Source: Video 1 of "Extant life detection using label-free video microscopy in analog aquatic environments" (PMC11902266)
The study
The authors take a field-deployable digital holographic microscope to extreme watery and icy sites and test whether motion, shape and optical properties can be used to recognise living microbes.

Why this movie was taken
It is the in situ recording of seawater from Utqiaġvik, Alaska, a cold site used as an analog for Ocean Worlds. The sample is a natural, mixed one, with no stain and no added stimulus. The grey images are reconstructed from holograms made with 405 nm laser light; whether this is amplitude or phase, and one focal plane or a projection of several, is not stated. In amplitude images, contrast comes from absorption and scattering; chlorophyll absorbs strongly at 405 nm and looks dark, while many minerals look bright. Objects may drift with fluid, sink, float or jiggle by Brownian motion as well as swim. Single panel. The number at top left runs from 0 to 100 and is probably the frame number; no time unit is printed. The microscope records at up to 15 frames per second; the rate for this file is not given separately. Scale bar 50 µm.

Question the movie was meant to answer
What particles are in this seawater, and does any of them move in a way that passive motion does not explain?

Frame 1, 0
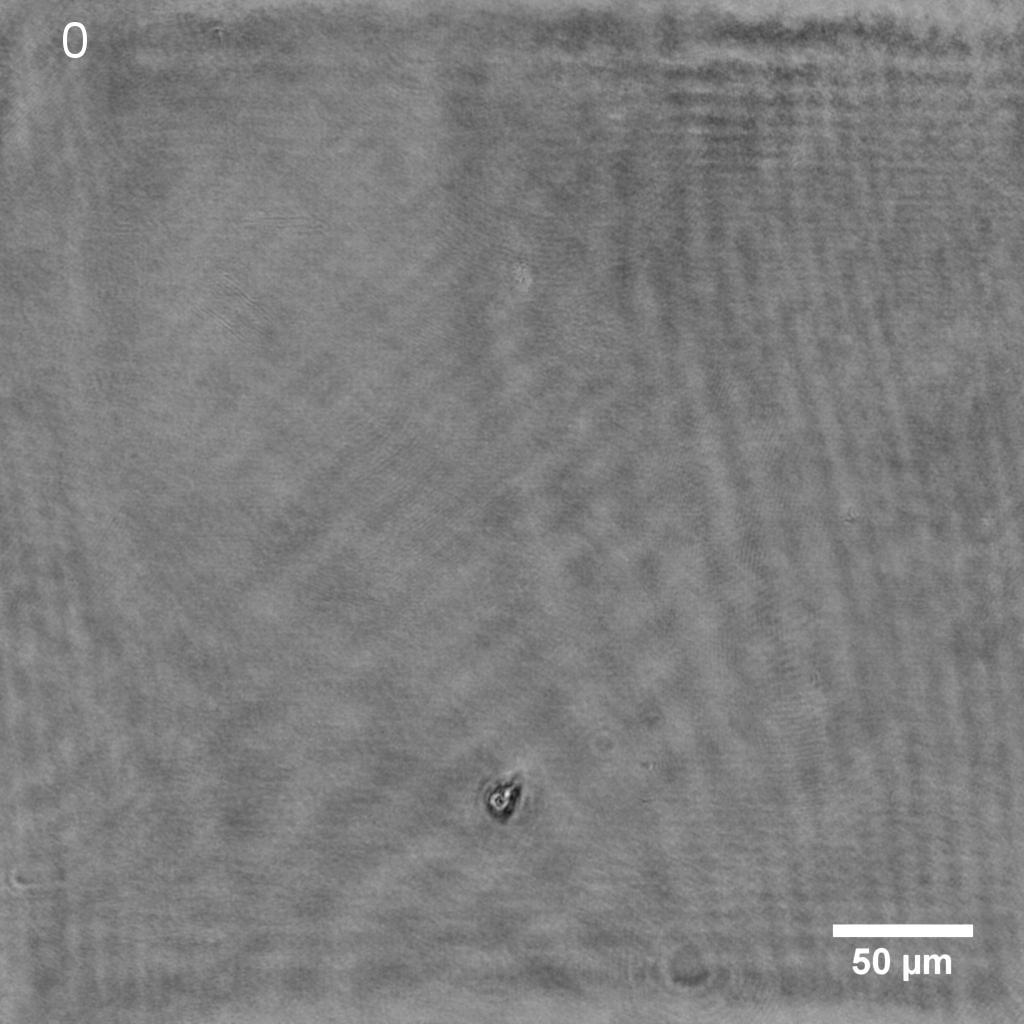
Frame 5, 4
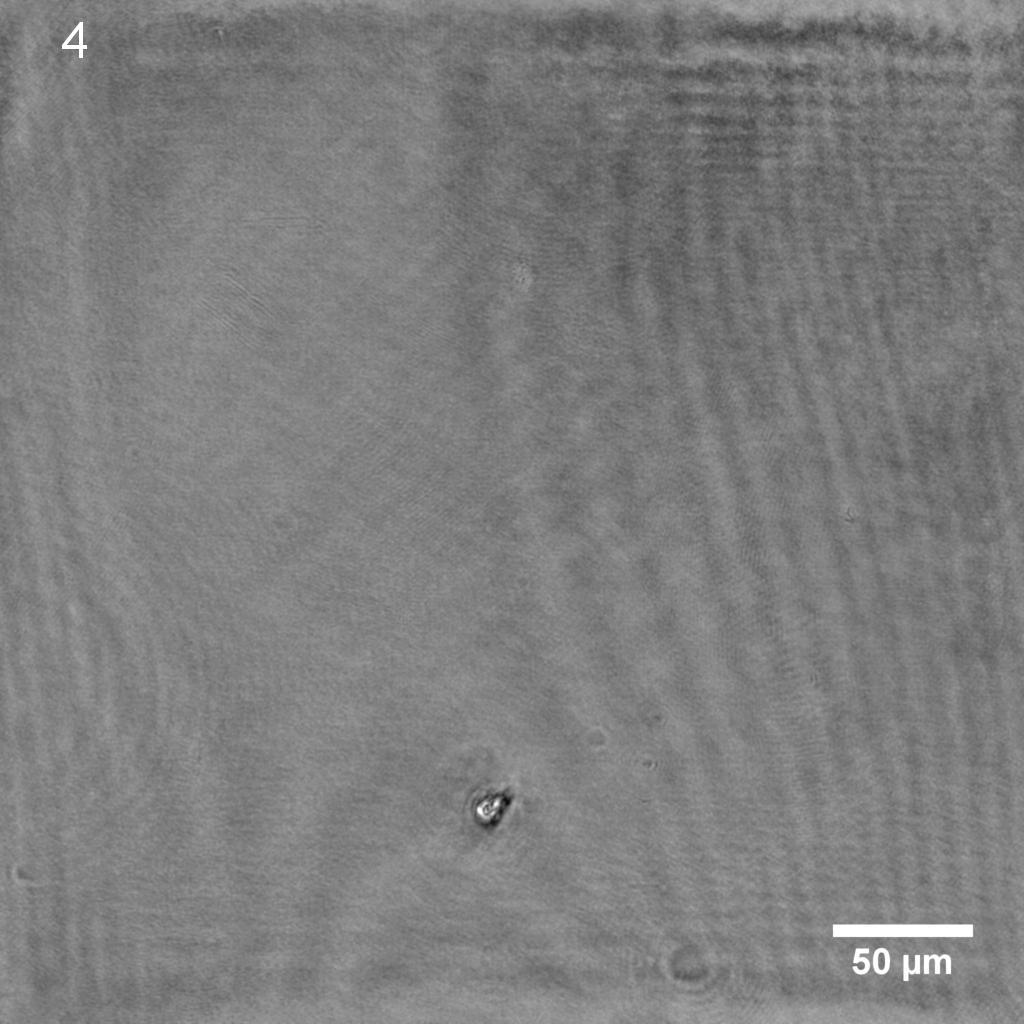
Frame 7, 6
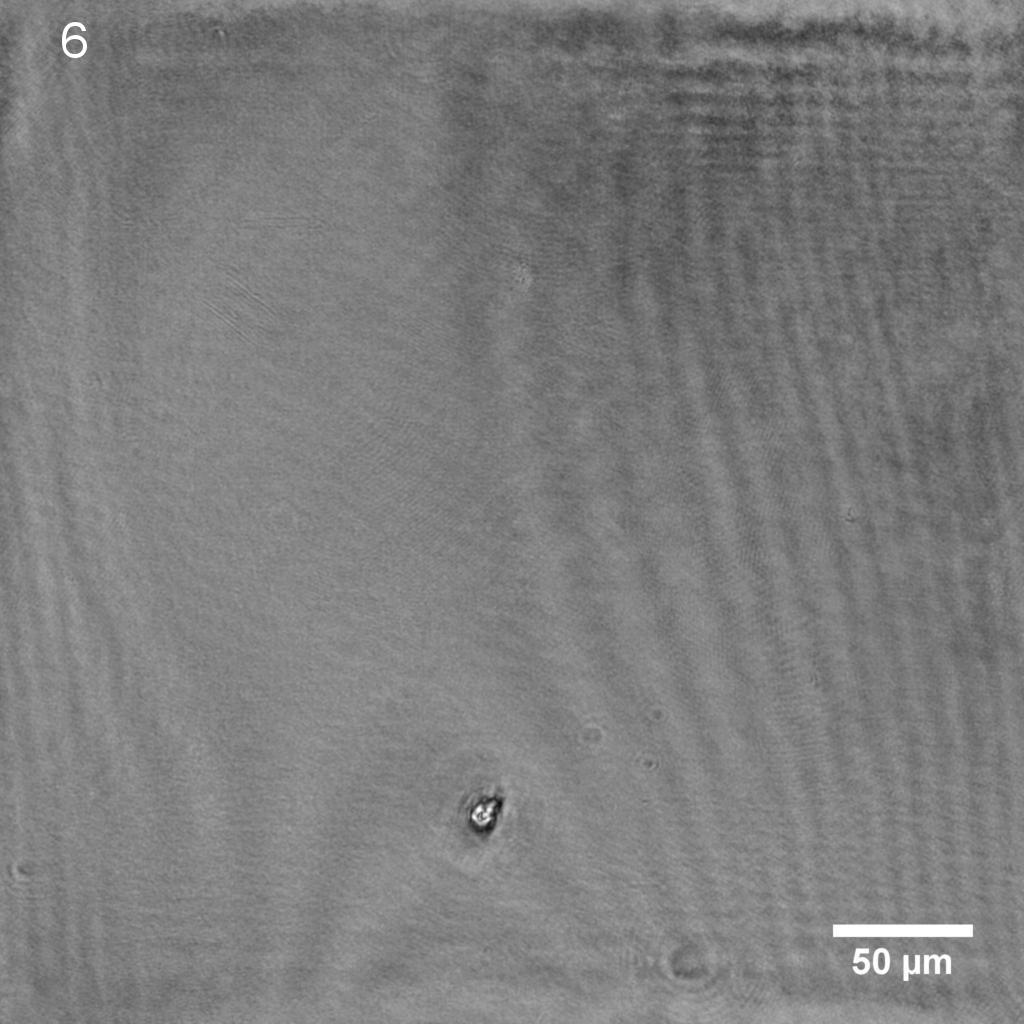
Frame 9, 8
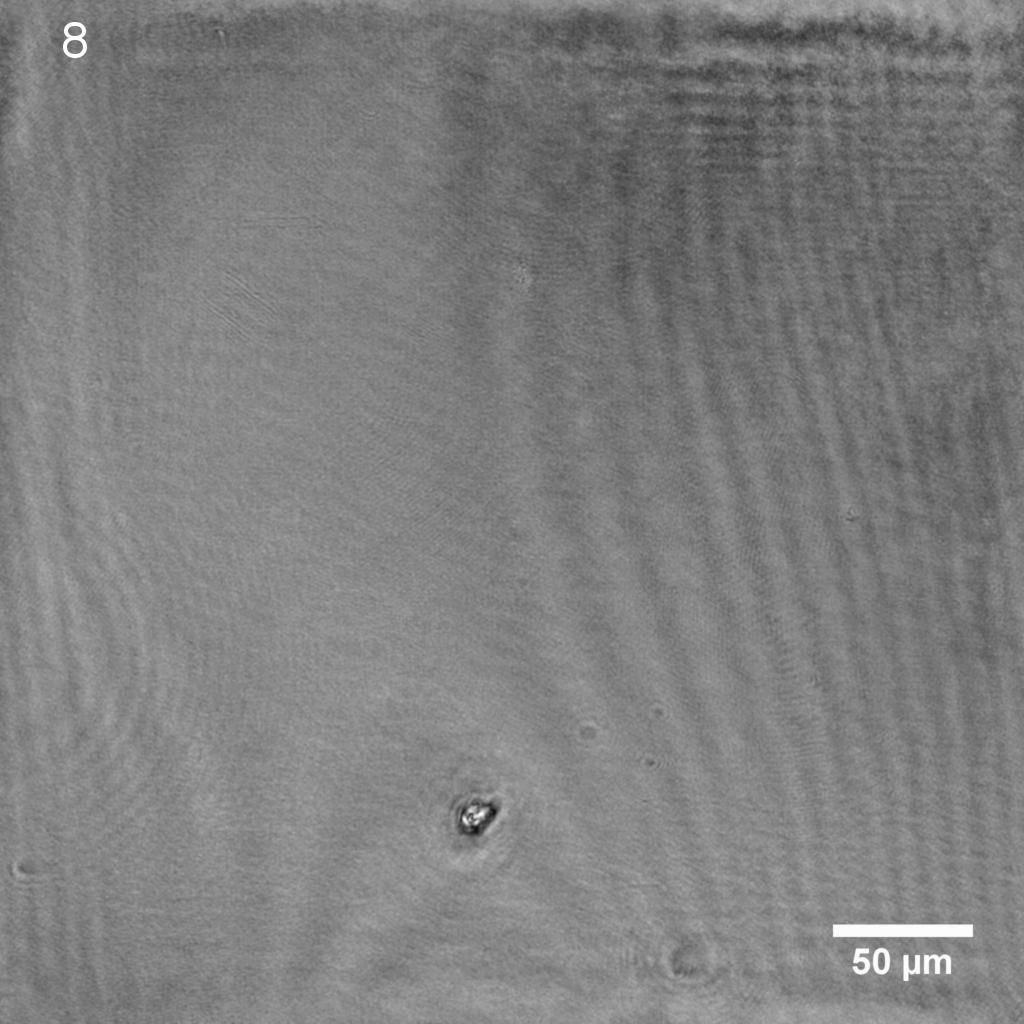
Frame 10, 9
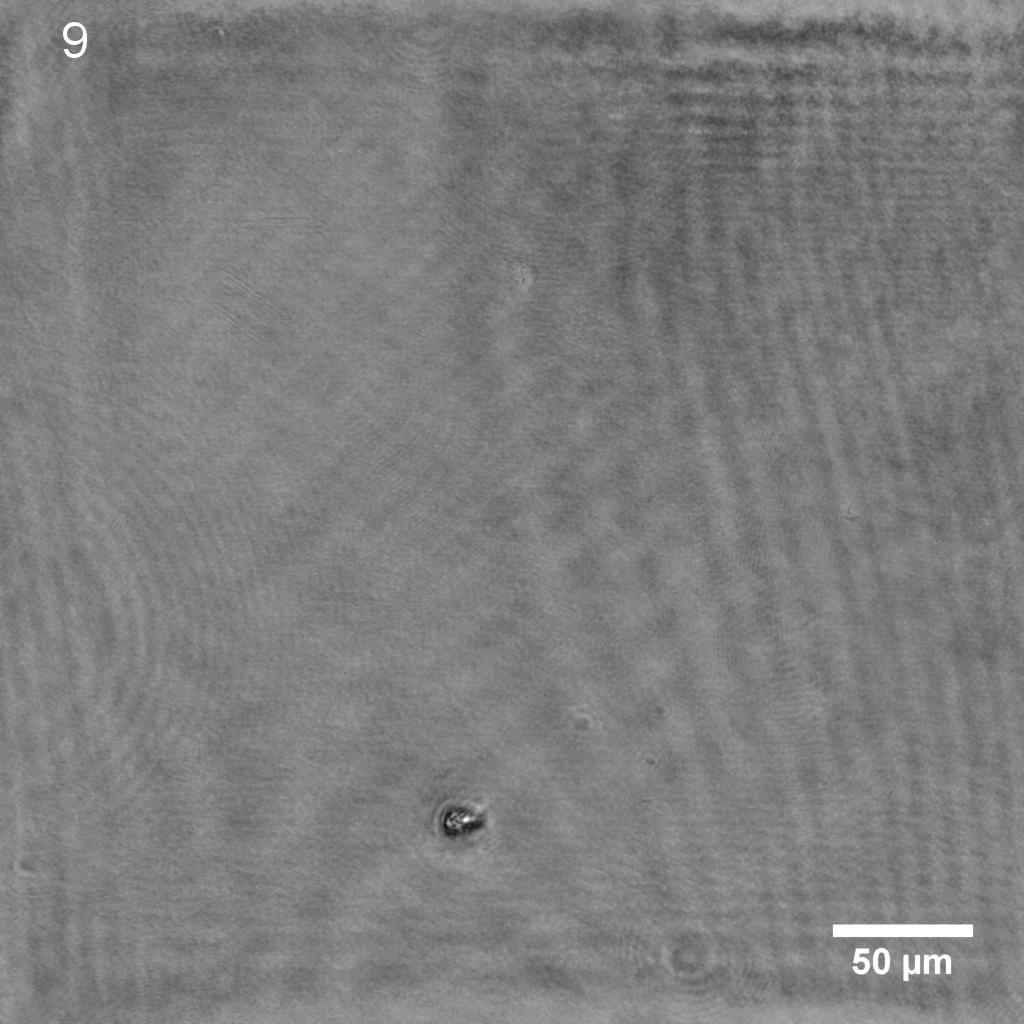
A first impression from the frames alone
Two separated particles show similar go, stall and go-again sideways motion. Seen: both move sideways against the drifters early on, both lose most of this sideways motion mid-movie (small particle from about clock 25–28, large one from about 37), and both resume it in the same sense at about clock 45–50. The compact drifter near one edge and the large ringed drifter keep a steady course. Established: the flow made by a swimmer this size should be very weak many body lengths away, so direct pushing is unlikely. Inference: either both lie in a layer with unsteady flow, which would weaken the case for voluntary pausing, or both are motile and share a cue, or it is chance. The large particle's sideways speed is several times greater and the stalls begin at different times, so the match is only partial. The notes treat these two tracks separately.

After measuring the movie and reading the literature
Two swimmers pause; no shared cause shown
In one movie of Arctic seawater two moving particles, probably swimming cells, each slow once and set off again, but two passive specks near the smaller one do not stop and go with it and the two particles' timing matches no better than chance, so no shared current or signal is shown.

In one movie, two of two particles named by the reader slow down once and set off again. After removing the common drift, the small one moves at 1.3-1.55 µm per frame to frame 24, 0.15-0.23 in frames 31-42, and about 1.1 from frame 49. Passive tracers score 0.11-0.24. The large one moves at 3.7-3.9, falls to 0.8 in frames 43-48, then reaches 5.8. Much of its sideways 'stall' is a turn, because it is still climbing at 7-10 pixels per frame around frames 35-39.

The main test was whether the water stopped and started. The reader's two drifters are not at the small particle's depth, but specks A and B lie 20-57 µm to its side to frame 53 and, from about frame 14, within roughly 20 µm in unsigned depth. Neither of the two follows its stop and go (sideways r = -0.03 and -0.16). They are not perfectly steady: A lost 0.9 pixels per frame of sideways speed when the small particle restarted, and B slowed vertically. A more distant drifter, E, correlates at -0.64 with the large particle, in the opposite sense. These changes are 0.5-0.9 pixels per frame, against about 3.5 and 15 in the two particles. A shared layer is therefore unlikely for the small particle; for the large one no close tracer at known equal depth exists.

The second test was whether the two are linked. The small one stalls about ten frames earlier, while the large one still runs. Restarts are within a few frames. Sideways correlation is 0.57 on about six effective samples, p = 0.054 at zero lag and 0.39 with lag free; vertical correlation is -0.44. One event per particle can neither prove independence nor support a common cause.

What is seen is motion well beyond drift with a slow phase in each. What is untested is why: propulsion, wall contact, depth motion of the large particle and response to light steps were not resolved. A final arrest of the small particle after frame 66 is possible, but a faint mark was already there.

The paper says motile cells are seen in this sample; S7 Fig and Fig 5 do not show this pairing. Slowing, turning and restarting is known in marine Heterosigma and run-stop-run in Pyramimonas. Four other movies gave no usable pair. The most I would keep is that two particles in this movie are very likely motile and intermittently so; shared timing is not shown.

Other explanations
(1) Unsteady flow in a shared layer: about 5%. For: A dips sideways at f48-60, E at f37-48, and E's sideways velocity correlates with L at -0.64 and with C at -0.30. Against: the E correlation has the opposite sign, B does not dip sideways, 0 of 5 tracers with data in the window (A, B, D1, D2, E) correlate above +0.19 with L or C, and their changes are far too small. H, K and T appear too late to test the stall. Rejected more firmly for C than for L, whose nearest long-lived edge drifter D1 is 74-178 µm away.
(2) Shared cue such as light or vibration: about 8%. For: near-coincident restarts and a fringe-pattern change at f45-46. Against: onsets 10 frames apart, other changes (f32-34, f60-61) without an obvious joint response. No statistical test of the light steps was made.
(3) L pushing C: about 3%. Separation grows from 41 to 121 µm; A and B are not moved like C. No flow model was fitted.
(4) Motion along the optical axis mimicking a stall: about 5%. C's |z| stays 3-12 µm at f26-46, with several-µm resolution; not excluded for L.
(5) Timing or splice artefact: about 1%; all drifters would stall together, and only one duplicate frame was found.

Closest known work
Nearest, opened: PMC9586295 (passages), Heterosigma akashiwo, a marine biflagellate with sharp turns in the bulk and more near walls; it also cites C. reinhardtii decelerating then accelerating at a wall with about 1 s residence. Same: a small swimmer slows, turns and restarts. Differs: wall contact and species known there, only inferred here.
Opened: PMC7616082 (passages), Pyramimonas octopus, runs of order 1 s and stops of order 10 s. Same: run-stop-run of a single marine cell. Differs: flagella resolved, stops longer.
Opened: PMC4728210 (passages), holographic microscopy in Greenland sea ice, motile eukaryotes told apart from sample drift. Differs: no paired stalls in the passages read.
Not opened, lead only: PMC12423643, surface dwell times by holography. One search for synchronised pausing found no matching case.
What is left as new: nothing shown; only a field example of intermittent motion in two unidentified particles.

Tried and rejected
Shared flow: tracer correlations were computable for 5 of 8 tracers (A, B, D1, D2, E); the largest is E with L at -0.64, opposite in sign. Cross-correlation with lag scan and phase-randomised surrogates: no match above chance with lag free. The zero-lag value is borderline and was reported. The signal-to-noise column in a check was wrongly indexed and is not used; D1 and E depths there are unstable in early frames. The L track of a check was noisy and replaced by the core track of a check. C after f66 is a weak stationary ring where a faint mark already existed, so it is not counted as a second stall. A check returned nothing and was replaced by a check. Signed depth could not be recovered. My first draft counted tracer T against shared flow; T is tracked only from f48 and cannot test the pause, so it was removed.

